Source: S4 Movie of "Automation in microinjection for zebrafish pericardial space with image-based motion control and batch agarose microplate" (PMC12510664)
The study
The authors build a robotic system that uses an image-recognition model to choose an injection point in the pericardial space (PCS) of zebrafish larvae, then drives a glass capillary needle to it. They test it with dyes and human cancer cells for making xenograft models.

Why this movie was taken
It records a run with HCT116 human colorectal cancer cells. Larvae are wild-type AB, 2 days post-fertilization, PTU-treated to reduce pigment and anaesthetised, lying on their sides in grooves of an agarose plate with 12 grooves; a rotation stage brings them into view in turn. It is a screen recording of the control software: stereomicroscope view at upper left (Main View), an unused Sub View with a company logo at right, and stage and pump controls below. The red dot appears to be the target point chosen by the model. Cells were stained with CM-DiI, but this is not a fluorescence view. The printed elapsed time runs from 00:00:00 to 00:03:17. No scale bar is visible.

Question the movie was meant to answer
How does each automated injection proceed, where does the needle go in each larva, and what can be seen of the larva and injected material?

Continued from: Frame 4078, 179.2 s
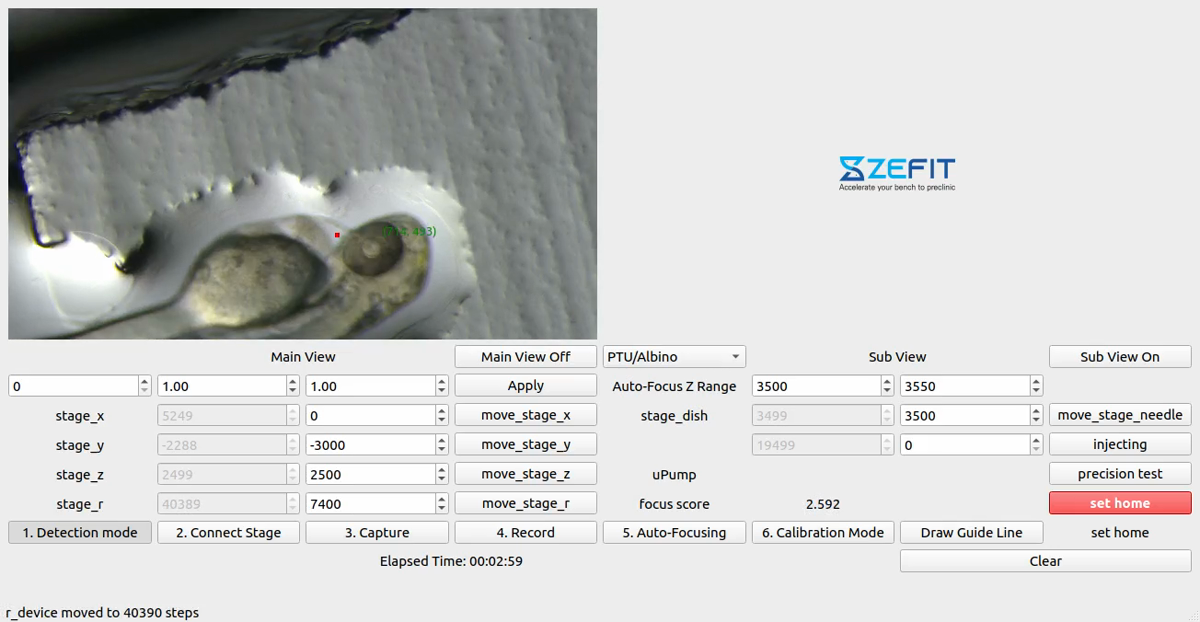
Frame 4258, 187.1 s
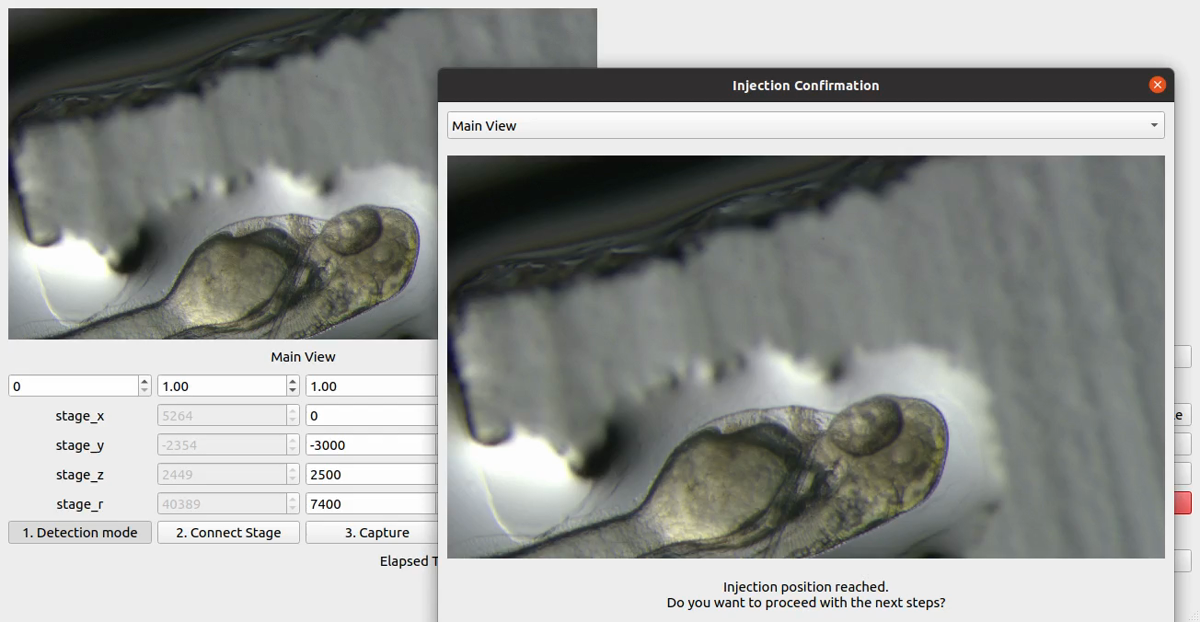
The twelfth larva is now held at the injection position, and its body has probably rolled under the needle's push. The target sits in the clear wedge between yolk and eye. From 183.9 to 184.9 s, spanning the reported final advance, the eye moves to the ventral outline and becomes more oval, exposing more of the domed head. It hardly moves further by 187.1 s. No tail flick is visible, which again fits passive turning under anaesthesia.

Clear tissue over a dark front yolk margin is already visible at 181.8 s, as focus changes and before the final advance. This appearance alone is therefore partly anatomy and focus; only a change in a larva already held still points to fluid entry. The margin looks more sharply notched as the body rolls, when a push on soft yolk could contribute.

A narrow bright gap with dark edges behind the eye may be folded tissue or part of the needle. The wedge is not yet brownish, no clumps emerge and no yolk escapes, so HCT116 delivery is not evident.

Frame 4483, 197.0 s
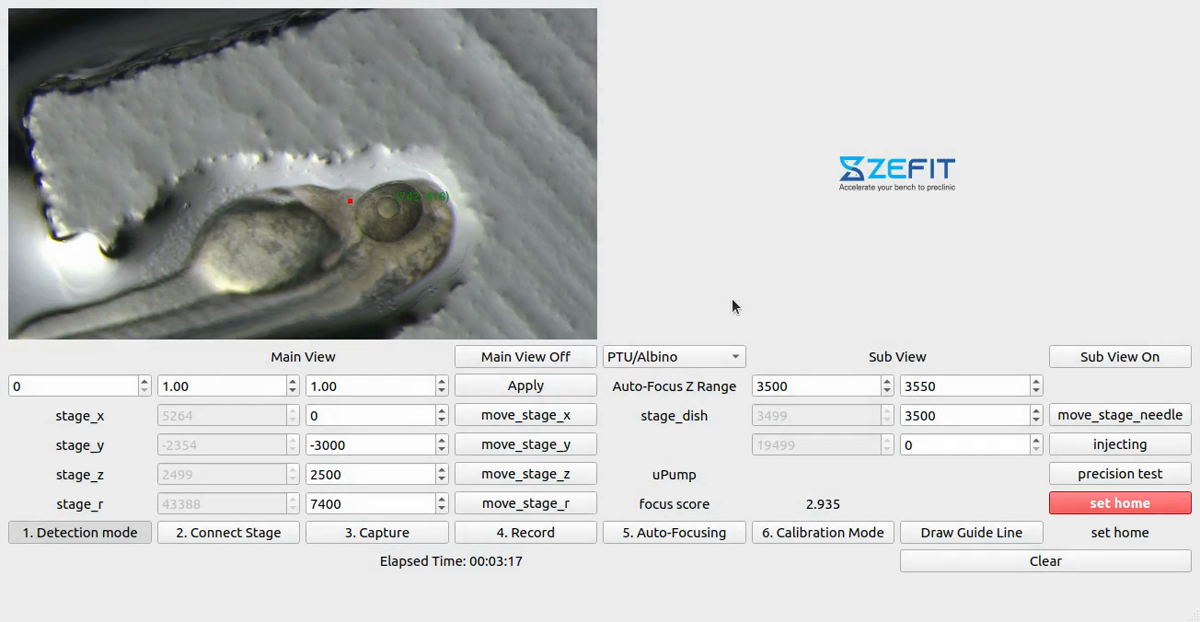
The twelfth larva probably receives a small dose before release, and the larva that follows is probably the first one, back after a full turn of the plate. The twelfth holds its rolled pose, and from about 190 s the wedge beside its front yolk becomes slightly darker, staying so once the needle has withdrawn, at 192 to 193 s. The change is weaker than in the seventh or tenth larva, and focus shifts at the end, so delivery is likely but less certain. No clumps emerge and no yolk escapes.

The next larva would be a thirteenth on a twelve-groove plate; its groove outline matches the first, and small round bodies again lie around its yolk. If it is the first larva, its pericardial wedge, pale before injection, is now uniformly brownish and about a fifth darker at nearly the same focus, while eye and yolk look unchanged. That suggests injected HCT116 cells have stayed in place for about three minutes. Its smooth yolk shows no obvious collapse. New round bodies over the back of the head are probably leaked cells. A target is marked again, but no needle follows before the run ends.

Overall, most larvae show likely filling of the pericardial region, and the third, sixth and ninth show spill outside it. Fluorescence would be needed to prove cell identity and number.

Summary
The system is an anaesthetised 2-day-old zebrafish larva whose fluid-filled pericardial space, between yolk and head, is meant to receive human HCT116 cells. Twelve larvae pass through the same cycle: focusing, target choice, needle advance, a hold of about 3 to 10 s during which material is released, then withdrawal (first at about 13–18 s, twelfth at about 185–192 s).

Where it can be followed, the capillary crosses the trunk behind the head toward the front of the yolk. Most larvae are pushed or rolled within about a second as the needle advances, the eye moving toward the ventral outline and often staying there. No yolk visibly spills and no larva flicks.

During the hold, the wedge between yolk and eye turns brownish, often in sudden steps, and the front yolk draws back. This is probably suspension entering the pericardial space; it is clearest in the fifth (80.5 s), seventh (108.6–109.7 s) and tenth (154–156 s) larvae. The third (50–54 s), sixth (93–99 s) and ninth (135–141 s) spill material outside. At 197 s the first larva returns, with the same groove outline after twelve nearly equal stage turns. Its wedge is browner than at 0 s and its yolk shows no obvious collapse.

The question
The movie answers much of this. It clearly shows the injection sequence and that targets fall in the clear tissue between yolk and eye (0.0, 58.2 and 197.0 s). The same wedge fills with dye in the study's phenol red and trypan blue runs, so it is the pericardial region or overlies it. Needle direction is clear in several larvae (29–31, 48.3, 62–66, 76 and 92 s), but depth is not, and in later larvae the entry site is largely hidden (153.1 s).

Likely filling within the body outline is seen in the first, second, fourth, fifth, seventh, eighth, tenth and eleventh larvae, and more weakly in the twelfth. Spill is very likely in the third, sixth and ninth; how much also entered them is unknown. In the sixth the ventral wedge stays clear, so that injection probably largely missed. Single cells are visible only in the spills (54.5 and 97–99 s) and probably inside the needle (92 s). Without fluorescence, cell number and identity inside are not proven. Flickering in the wedge of held larvae (149–152 s) is probably heartbeat, but chambers, cardiac injury, later graft retention and survival remain unanswered.

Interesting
1. Larvae probably roll passively as the needle advances (third, 42.5–42.9 s; eighth, 119–120.2 s; ninth, 132.9–133.6 s). The target is chosen beforehand, so the tip could meet different tissue than intended. I am fairly confident of the roll, not of its effect. Side-view imaging and repeated target detection during advance would test this.

2. Filling comes in pulses after a delay, in larvae lying still: one step in the fifth, two in the fourth and seventh, at least three in the tenth and eleventh. Repeated pump pulses or a partly clogged needle, which is common in robotic cell injection [PMC13055049], would explain this, and in the eleventh the yolk moves before the wedge browns, perhaps because fluid precedes cells. The pulses are clear; their cause is a guess. Recording pump commands beside CM-DiI fluorescence would test it.

3. The third, sixth and ninth larvae spill cells over the skin, while others keep a sharply bounded tint. Backflow through a poorly sealed puncture or a tip outside the cavity could explain this; I cannot tell which. Adhesion may hold the sixth larva's clumps together. Confocal imaging of CM-DiI in larvae with labelled skin, and comparison of doses, would separate these.

4. The front yolk is displaced without visible leakage (fourth, 64–66 s; eleventh, 168–175 s). The yolk syncytial layer and overlying skin may bear the load of injected fluid and needle. My confidence is moderate. Membrane-labelled larvae and empty-needle controls would show recovery or hidden damage.

